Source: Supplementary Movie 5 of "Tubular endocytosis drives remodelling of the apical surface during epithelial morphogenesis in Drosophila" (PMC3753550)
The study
The authors film living early Drosophila embryos during cellularization, when the shared cytoplasm with about 6,000 nuclei is divided into single epithelial cells. They ask how the apical surface (the outer face of the cells) changes shape in this period, and whether endocytosis is involved.

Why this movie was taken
It follows the endosomal machinery at the apical surface in an embryo with no mutation or drug treatment described. EGFP was inserted at the endogenous Rab5 locus, so GFP::Rab5 (white) is made at physiological levels. Rab5 is a small GTPase of the plasma membrane, clathrin-coated vesicles and early endosomes; the paper treats bright Rab5 puncta here as endosomes. Single panel, apical face-on view by TIRF microscopy, which lights only a thin layer next to the coverslip. Cell outlines and nuclei are not labelled. The printed clock runs from 0.00 to 100.08 min, about 0.24 min per distinct frame (calculated from the frame count); many frames are repeats. Scale bar 5 µm.

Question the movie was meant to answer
How does the GFP::Rab5 signal at the apical surface behave over cellularization, and does the number or brightness of puncta change or stay the same?

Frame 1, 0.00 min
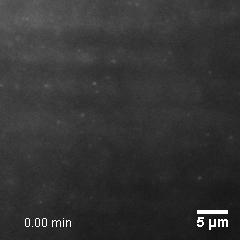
The embryo is turning a shared cytoplasm with about 6,000 nuclei into an epithelium, as furrows of plasma membrane grow inward between the nuclei. From other work, the apical surface above each nucleus begins this period thrown into microvillus-like folds, a store of membrane that flattens as the furrows lengthen. Endocytosis could help by removing or rerouting apical membrane. Rab5 is a marker for that route: its GDP-bound form is held soluble in the cytosol, while its GTP-bound form sits on membranes, where it recruits effectors that tether and fuse incoming vesicles into early endosomes. GFP::Rab5 made at endogenous levels should therefore show a cytosolic haze plus puncta wherever enough Rab5 gathers on one compartment, and the movie asks whether that apical population changes.

At the start the apical cortex holds few Rab5 endosomes. Roughly fifteen to twenty faint, near diffraction-limited puncta are scattered over a field that should cover a few dozen future cells, so fewer than one per cell, and most Rab5 signal is diffuse, probably cytosolic or on vesicles too dim to resolve. Early endocytic traffic here thus looks sparse, although TIRF would miss endosomes lying deeper or where the folded surface stands off the coverslip.

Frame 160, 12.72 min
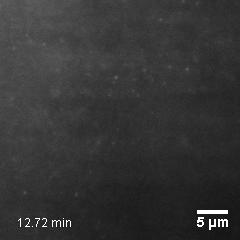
The apical endosome population stays sparse through these first 13 minutes, but its members are replaced quickly. About fifteen to twenty dim Rab5 puncta are still present and the diffuse signal is unchanged, yet only about four in ten puncta have a counterpart within half a micrometre a quarter of a minute later, about one in eight after 0.7 min, and none beyond chance after two minutes. The cortex as a whole does not drift, so this is turnover of individual compartments. An unchanging count with changing members suggests a low steady state, in which endosomes reach the cortex about as often as they leave it.

Loss could mean transport deeper, fusion with another endosome, or Rab5 returning to the cytosol after GTP hydrolysis. Allowing for longer sideways steps recovers few more matches, although dim puncta flickering around visibility probably exaggerate the turnover. A brighter close pair near 10.6 min and a loose group of puncta now could be endosomes gathering over one or two cells, but neither exceeds the fluctuation seen so far. Any large apical rise in Rab5 endosomes has not yet begun.

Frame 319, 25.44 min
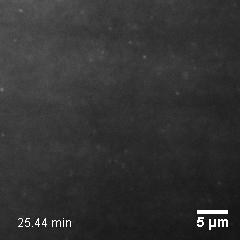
The apical cortex still keeps its Rab5 endosome population low and changing in membership: at 25.44 min roughly fifteen dim puncta are visible, within the earlier range, and none can be confidently matched to one seen about two minutes before. The somewhat brighter, more numerous puncta near 14.9 min, including a tight cluster and one broader spot, are not sustained by 17 min. The same is true of a bright punctum near 21 min. Such brief bright structures could be endosomes fusing or clustering, or simply moving closer to the coverslip, where TIRF excites them more strongly.

The diffuse Rab5 signal also stays about level, so there is no sign of a large shift of Rab5 from cytosol to membranes, and bleaching is unlikely to be hiding a marked rise in puncta. If apical endocytosis is to drive surface remodelling, its stronger phase has probably not started; the surface itself is unlabelled, so whether its folds persist cannot be judged here.

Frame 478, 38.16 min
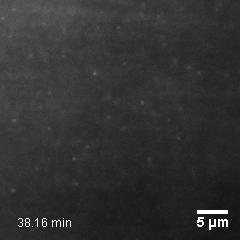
The apical cortex is slowly gaining Rab5 endosomes, though the population remains sparse. About thirty puncta are resolved at 38.16 min against about twenty at 25.44 min, and counts averaged over successive two-minute windows climb with only small dips between, so the rise is gradual and sustained. It still leaves probably less than one resolved endosome per cell, scattered rather than concentrated over particular cells, and most stay dim.

Membership keeps turning over: a bright punctum near 32 min is gone a quarter of a minute later, and one at 36 min was absent a quarter of a minute before. Endosomes that enlarged by fusion and stayed docked at the cortex should have persisted and brightened, so the cortex is probably a transit zone, with compartments moving deeper or losing Rab5, although a fast sideways move would look the same.

The diffuse Rab5 signal falls by a few per cent, so the extra puncta are not produced by a general brightening, and nothing suggests mass recruitment from the cytosol. This is the first sign of stronger apical endosome traffic, though still a small one.

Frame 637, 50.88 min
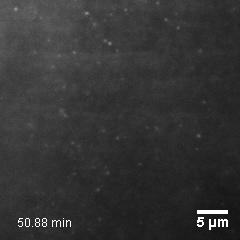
The apical cortex now carries more Rab5 endosomes, so early endocytic traffic appears to be picking up. About forty-four puncta are resolved at 50.88 min, against about thirty at 38.16 min and about twenty at 25.44 min. The path is uneven: averages over the preceding minutes lie nearer thirty, with dips near 42 and 49 min, so this frame is a high point on a slow climb. With cells about 6 µm wide, as known from other work, this is close to one resolved endosome per cell.

The brighter endosomes are becoming somewhat commoner, rising from about one in six at 38.16 min to about a third of the puncta in this frame. Their membership still changes quickly, and the fraction surviving a quarter of a minute is the same as in the first 25 min. More endosomes with unchanged survival fit a higher arrival rate better than slower departure. A close pair and an elongated structure could be endosomes meeting, but a still view cannot show fusion. Flattening of the surface against the coverslip could also bring more endosomes into the TIRF layer, although the diffuse Rab5 signal shows no clear matching rise.

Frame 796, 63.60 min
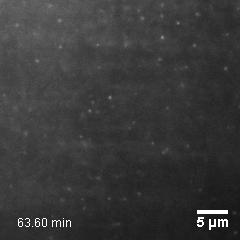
The apical cortex now carries more Rab5 endosomes than in any earlier note: roughly fifty-five puncta at 63.60 min against about forty-four at 50.88 min, or somewhat more than one resolved endosome per cell. The climb is uneven, with fewer puncta near 59 and 61 min, but both dips stay well above the levels of the first 25 min, so the rise in early endocytic traffic is real.

Most endosomes remain small and fairly dim, yet brighter ones are becoming commoner alongside the rise in number, so each compartment may also be gaining Rab5. New puncta appear about half again as often as between 25 and 50 min, while the fraction surviving a quarter of a minute is unchanged. That points to more frequent formation at, or delivery to, the cortex.

One site departs from this fast exchange: a moderately bright punctum occupies nearly the same place in most samples from 59 to 63.6 min. It may be a compartment held at the cortex or a site that repeatedly produces endosomes. The diffuse Rab5 signal has begun to rise, by about a tenth since 50.88 min, so some of the gain could come from the surface lying closer to the coverslip.

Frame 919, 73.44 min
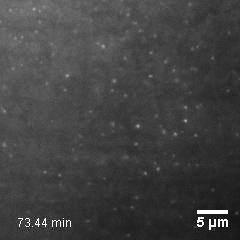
The apical cortex is now clearly accumulating Rab5 endosomes: roughly seventy-five puncta are resolved at 73.44 min against about fifty-five at 63.60 min, and the averages climb steadily throughout. For cells about 6 µm wide, that is nearly two resolved endosomes per cell, so the earlier drift has become a sustained rise.

Bright puncta are also several times commoner than ten minutes ago, so individual compartments may be gaining Rab5 by fusion or recruitment, though lying closer to the coverslip would look the same. Turnover continues: a bright punctum at 63.6 min is gone by 64.1 min, and the one at nearly the same place at 65.3 min appears only after about a minute's gap, so it is probably a second arrival. A few bright endosomes now hold on for two minutes or more.

The diffuse signal rises too, by about a sixth since 63.60 min and nearly a third since 50.88 min. Cytosolic Rab5 is therefore probably coming closer to the coverslip as the surface flattens, unless Rab5 itself is increasing. Uniform brightening cannot create this many puncta, because they also multiply relative to the haze. More apical membrane uptake remains the likeliest cause, with flattening as a contributor.

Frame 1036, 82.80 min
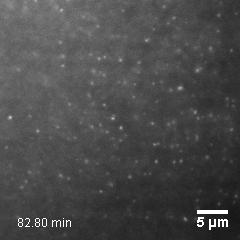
The apical cortex keeps accumulating Rab5 endosomes: roughly 110 puncta are resolved at 82.80 min against about seventy-five at 73.44 min, probably two to three per cell. The rise is gradual until about 80 min and then steps up.

A few compartments also become much brighter than their neighbours. Two intense puncta about 1 µm apart build up from 79.4 min and stay side by side until 80.40 min; a quarter of a minute later only one remains, slightly displaced, and it can be followed until about 82.3 min. This resembles fusion, but the survivor carries only about a third of the pair's combined signal, so more probably one endosome left the TIRF layer, or a fused one sank deeper. Large endosomes therefore linger at the cortex for a minute or more before leaving, as cargo moving inward would, while most small ones are still exchanged within half a minute.

The diffuse Rab5 signal rises by about another sixth, to roughly one and a half times its level at 38 min. Closer contact as the surface flattens is a likely reason. The puncta multiply far more than the haze, so increased uptake remains the likeliest driver of their number.

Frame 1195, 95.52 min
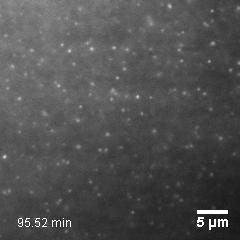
The apical cortex now holds a plateau of Rab5 endosomes: about 115 puncta are resolved at 95.52 min, the same as at 82.80 min, and averages between vary around one level with no trend. Brightness has nearly levelled too. Intense puncta recur from 85 to 93 min and are somewhat commoner than at 82.80 min, but the spread of brightness hardly changes after about 88 min, so individual compartments are probably no longer gaining much Rab5.

Exchange continues, since most puncta have no counterpart within a minute. Against that background some bright endosomes stay: one intense punctum can be followed without a break from about 91 to 93.8 min, drifting only about a micrometre as it brightens, and probably remains, dimmer, until about 95 min. Several others last two minutes or more. The population thus mixes short visits with compartments held near the cortex, perhaps tethered or still fusing with incoming vesicles. A high, steady number with changing members fits sustained flux, with arrival matched by departure. The diffuse signal rises by under a tenth and then steadies, so Rab5 is not draining measurably from the cytosol, and contact with the coverslip is probably stabilising as well.

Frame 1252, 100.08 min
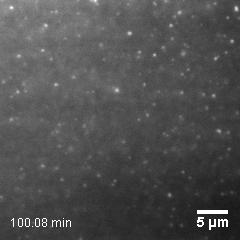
The apical cortex ends the movie still rich in Rab5 endosomes, with no further rise. Roughly 100 puncta at 100.08 min lie within the range of the preceding fifteen minutes, and the diffuse Rab5 signal is level. The plateau therefore holds, with arrival and departure roughly balanced.

Most endosomes are exchanged or displaced within about 0.7 min. A row of bright puncta at 96.96 min has largely broken up by 97.68 min. Yet one bright punctum at 99.36 min stays within about half a micrometre in every sample to 100.08 min, so some endosomes are held longer.

Over the whole movie, resolved puncta increase about sevenfold, from about fifteen to about a hundred, mostly after 60 min, and bright ones go from rare to common. New puncta appear four to five times as often late as early, while their average visible time lengthens by only about a third, so more frequent arrival accounts for most of the change. Increased apical endocytosis is the likeliest cause. The haze, however, ended more than half again as strong as at the start, so surface flattening against the coverslip probably adds to the count, and neither cargo uptake nor surface shape was measured here.

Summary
During cellularization, furrows divide the shared cytoplasm into cells while the protrusion-covered apical surface flattens, as a companion membrane movie from this study shows. Endocytosis could remove apical membrane: Rab5 and its effectors tether and fuse clathrin-coated vesicles with early endosomes (PMC514490). In this embryo the apical cortex held only about fifteen to twenty dim Rab5 puncta through the first 25 min, fewer than one per cell. The population climbed slowly to about thirty by 38 min, forty-four at 50.88 min and fifty-five at 63.60 min. It then rose faster, to about seventy-five at 73 min and 110 by 83 min, two to three per cell, and stayed near 100 to 115 until 100.08 min. Most puncta were exchanged within half a minute throughout, so the cortex is mainly a transit zone with faster arrival later, but late in the movie some bright endosomes stayed for minutes. The diffuse Rab5 signal rose from about 55 min to more than one and a half times its starting level, in parallel with the puncta, and levelled off after about 90 min.

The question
Apical Rab5 puncta do not stay constant; they increase about sevenfold, mainly after 60 min, and bright ones go from rare to common. The movie answers this clearly for direction and approximate timing, and the increase holds when puncta are counted by contrast against the local haze, so uniform brightening does not explain it. The exact factor depends on how faint a punctum is counted. The movie answers only partly for cause. Closer TIRF contact could raise both haze and puncta by bringing deeper endosomes into view. Nor does it show that uptake rose, that endocytosis reshapes the surface, or which furrow stage each time matches, since cargo, membrane and furrows are unlabelled. A companion movie of a shibire (dynamin) mutant, where protrusions persist for about 30 min, supports a role for endocytosis in flattening but does not test Rab5.

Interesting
First, the rise comes mainly from arrivals. New puncta appear four to five times as often late as early, while average visible time lengthens by about a third, from roughly 0.4 to 0.5 min. Confidence is moderate, because dim puncta flicker in and out of detection; faster imaging and cargo uptake would test whether each arrival is a newly formed endosome.

Second, number and brightness rise together, and a long-lived bright class emerges. One intense endosome was followed from about 91 to nearly 94 min, and several others lasted over two minutes, whereas no comparably bright punctum lasted that long between 50 and 65 min. These may be endosomes growing by fusion while tethered near the cortex. One close pair near 80.4 min became a single punctum, but with about a third of the combined signal, which argues against simple fusion in view. Confidence is high for the persistence and low for its cause; two-colour imaging with clathrin or microtubules would help.

Third, haze rises with the puncta. In the companion membrane movie, fine protrusions give way to broad patches against the coverslip late in cellularization, which would bring cytosolic Rab5 into the TIRF layer. In the companion side-view movie of GFP::Rab5, the apical layer does not brighten relative to deeper cytoplasm, which favours closer contact over more apical Rab5, although that movie is too coarse for small endosomes and comes from another embryo. Confidence is moderate; a membrane marker and a cytosolic reference imaged together would separate these.

